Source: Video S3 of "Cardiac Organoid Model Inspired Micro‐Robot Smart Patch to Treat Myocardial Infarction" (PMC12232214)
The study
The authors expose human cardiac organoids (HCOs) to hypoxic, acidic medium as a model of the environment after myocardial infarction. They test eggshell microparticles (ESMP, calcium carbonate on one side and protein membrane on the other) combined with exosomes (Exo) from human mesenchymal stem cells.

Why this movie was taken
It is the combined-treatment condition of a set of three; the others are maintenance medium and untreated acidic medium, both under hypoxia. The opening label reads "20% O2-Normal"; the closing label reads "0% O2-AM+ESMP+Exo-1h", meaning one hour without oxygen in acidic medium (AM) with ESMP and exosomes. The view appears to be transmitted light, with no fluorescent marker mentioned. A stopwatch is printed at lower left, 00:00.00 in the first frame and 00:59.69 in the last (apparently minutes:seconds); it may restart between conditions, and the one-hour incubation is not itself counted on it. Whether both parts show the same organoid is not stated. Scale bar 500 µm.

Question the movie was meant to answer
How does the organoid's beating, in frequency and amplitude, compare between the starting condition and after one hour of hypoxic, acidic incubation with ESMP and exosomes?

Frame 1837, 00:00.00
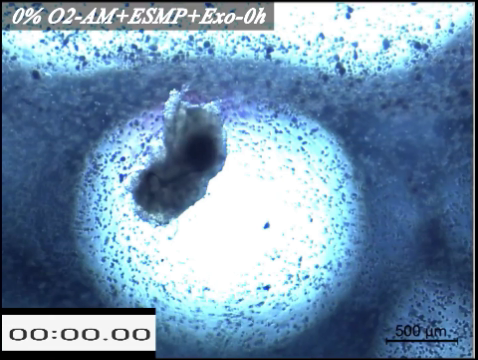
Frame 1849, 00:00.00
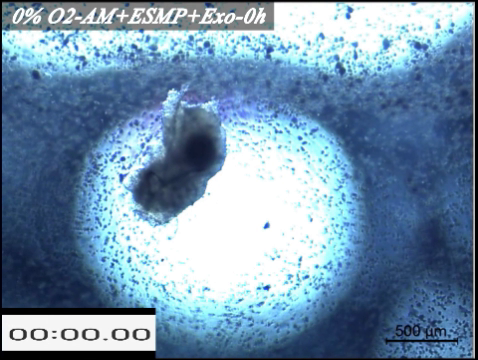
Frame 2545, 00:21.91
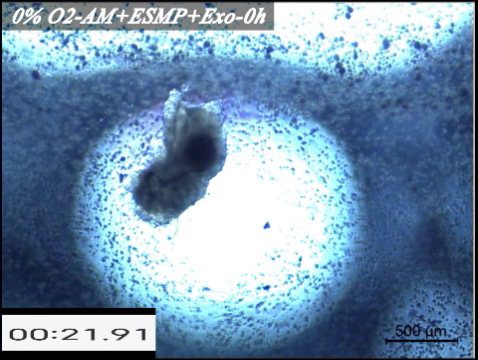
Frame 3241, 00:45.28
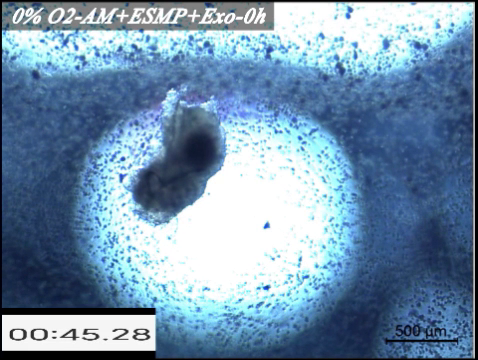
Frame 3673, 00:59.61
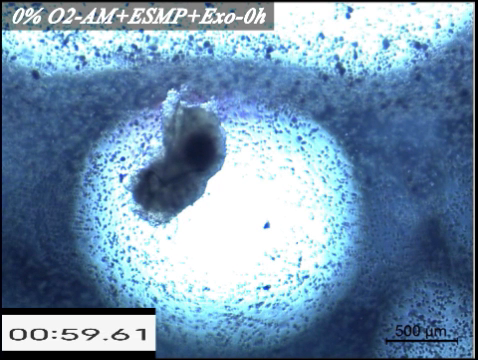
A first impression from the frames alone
Many beats become two-peaked as soon as acidic medium with ESMP and exosomes is present, while cycle rate hardly changes. Seen (per the interval measurements in the notes): at least half of the 0 h contractions have two peaks about 0.7 s apart with partial release between them, whereas baseline twitches look single; the cycle rate stays at 27 to 28 per minute against 29 to 30. This lasts the whole minute, so it is not one disturbance. Established: calcium-loaded cardiomyocytes can fire after-depolarisations, and slowed conduction can make two regions shorten in turn. Inference: carbonate dissolving in acid frees calcium ions as well as buffering, so the particles could themselves raise calcium load and trigger a coupled extra beat. Acid-slowed conduction, cooling or the new bent posture are alternatives. A possible pro-arrhythmic effect of the treatment material would matter for a heart patch.

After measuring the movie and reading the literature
Heart organoid beats in pairs after treatment starts
In one heart organoid filmed just after acid, eggshell particles and exosomes were added, the cycle rate stayed near 28 per minute but the average cycle contained two squeezes instead of one; the cause is untested, and paired beats also occur in a different organoid kept without oxygen in plain medium.

The tests that would decide the cause, voltage or calcium imaging and 0 h films of each ingredient alone, do not exist in this data set. What follows is about motion in one organoid.

At baseline it beat singly, 30 times a minute, with one apparent double. Filmed again at 0 h of hypoxic acidic medium with eggshell particles and exosomes, it ran 28 cycles at 27.7 per minute. A two-peaked beat is resolved directly in 11 of 28; the sampling, three frames per second, hides many of the rest. Folding all 28 gives two shortening peaks about 0.50 s apart in all five tracked regions, while a background particle stays still. A one-peaked waveform predicts held-out cycles worse, 14.5 against 9.3, though the alignment favours the two-peaked one. Of 15 cycles sampled in the trough, 12 dip below half and three do not. The first reader's observation stands; the spacing is shorter than stated, and 'at least half' rests on the fold.

The lobe gives up 70-77% of its shortening before squeezing again, and leads the tufts by only about 0.04 s. That favours two activations of the whole organoid over two regions taking turns. The electrical nature is inferred.

The calcium idea is untested and not favoured. Another organoid, in plain medium after an hour without oxygen, gave seven couplets and one triplet in nine events, so the material is not needed for pairing. That control is from a different time and has wider spacing, so it does not clear the material here. Acid alone cannot be judged at this sampling. Acid, hypoxia, handling and a saline that as written lacks potassium all changed together. In favour of calcium, the paper's H9C2 assay shows ESMP raising the calcium signal above acid alone; against, it stays below hypoxic standard medium.

Fig 2G plots one treated organoid at about 31, 55 and 27 bpm. Twenty-eight pairs would be 56 peaks, so this plotted acceleration may be paired beats counted singly. Against a general rule, the plain-medium film at 1 h yields 18 resolved peaks, not the 27-30 plotted. The text does not discuss rhythm. Fig S1's plot was not seen.

Double peaks in hypoxic human stem-cell cardiomyocytes are already published (PMC12515882). What remains is one organoid's example, and a caution that peak counting can turn pairing into an apparent rate increase.

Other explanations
1. Calcium from dissolving ESMP triggers the second beat. For: timing; the paper reports pH buffering by ESMP. Against: pairing without ESMP in S1; AM-only organoids also rise at 0 h in Fig 2G; H9C2 calcium signal with ESMP+Exo was below that in hypoxic DMEM/F12. However, ESMP raised that signal above AM alone in the same figure, which is in its favour. Not tested here. About 0.15.
2. Two regions shorten in turn because conduction is slow. Against: both peaks are in every tracked region, and the lag is about 0.04 s against 0.5 s between peaks. For: the lobe and tufts have different relative peak heights. About 0.1. Re-entry is not excluded.
3. Mechanical rebound or the new posture. For: posture differs from baseline. Against: second squeeze is about 75-80% of the first in the lobe and equal at the tufts. Posture was not tested separately. About 0.1.
4. Imaging artefact (texture overshoot, aliasing, drift, splice). Against: displacement agrees with intensity, background flat, baseline single under the same sampling. About 0.03.
5. Cooling or handling alone. Untested: S1 has no 0 h part. Included within the 0.65 for non-material causes.

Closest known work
PMC12515882 (opened), nearest: 0% O2 in hiPSC-CMs raises double-peak and multiple-peak calcium transients, together 35.9% of arrhythmic cases at 4 h. Same: human stem-cell cardiomyocytes, oxygen removal, double peaks. Left as new: double peaks in motion of one whole organoid at 0 h of an acid+ESMP+Exo mixture, with cycle rate nearly unchanged, and a probable mismatch with a plotted rate rise.
PMC8802108 (opened): aminophylline in beating hPSC-CM clusters separates rate increase from rhythm irregularity; no hypoxia, acid or carbonate.
PMC11882745 (not opened, abstract): organoid hypoxia/reoxygenation lowers beat amplitude.
PMC3433449 (not opened): afterdepolarisations in CPVT iPSC-CMs.
Searches in checks returned no title or opening on calcium carbonate particles causing paired beats.

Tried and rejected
Whole-frame differences mark both rise and fall and were not used for counts. PCA at 1 h was dominated by drift. Simple onset interpolation gave sampling-limited jitter of 0.16 s, replaced by template alignment. One folding script failed. S2 peak counts (38, 36, 12) have intervals at the sampling limit and fall far below the plotted 0 h AM values of about 62-117, so no claim is made about acid alone. S1 baseline is irregular with about 37 resolved events. Rejected: 0.7 s peak spacing; and my earlier wording that nearly every cycle is double, because only 11 of 28 are resolved directly.

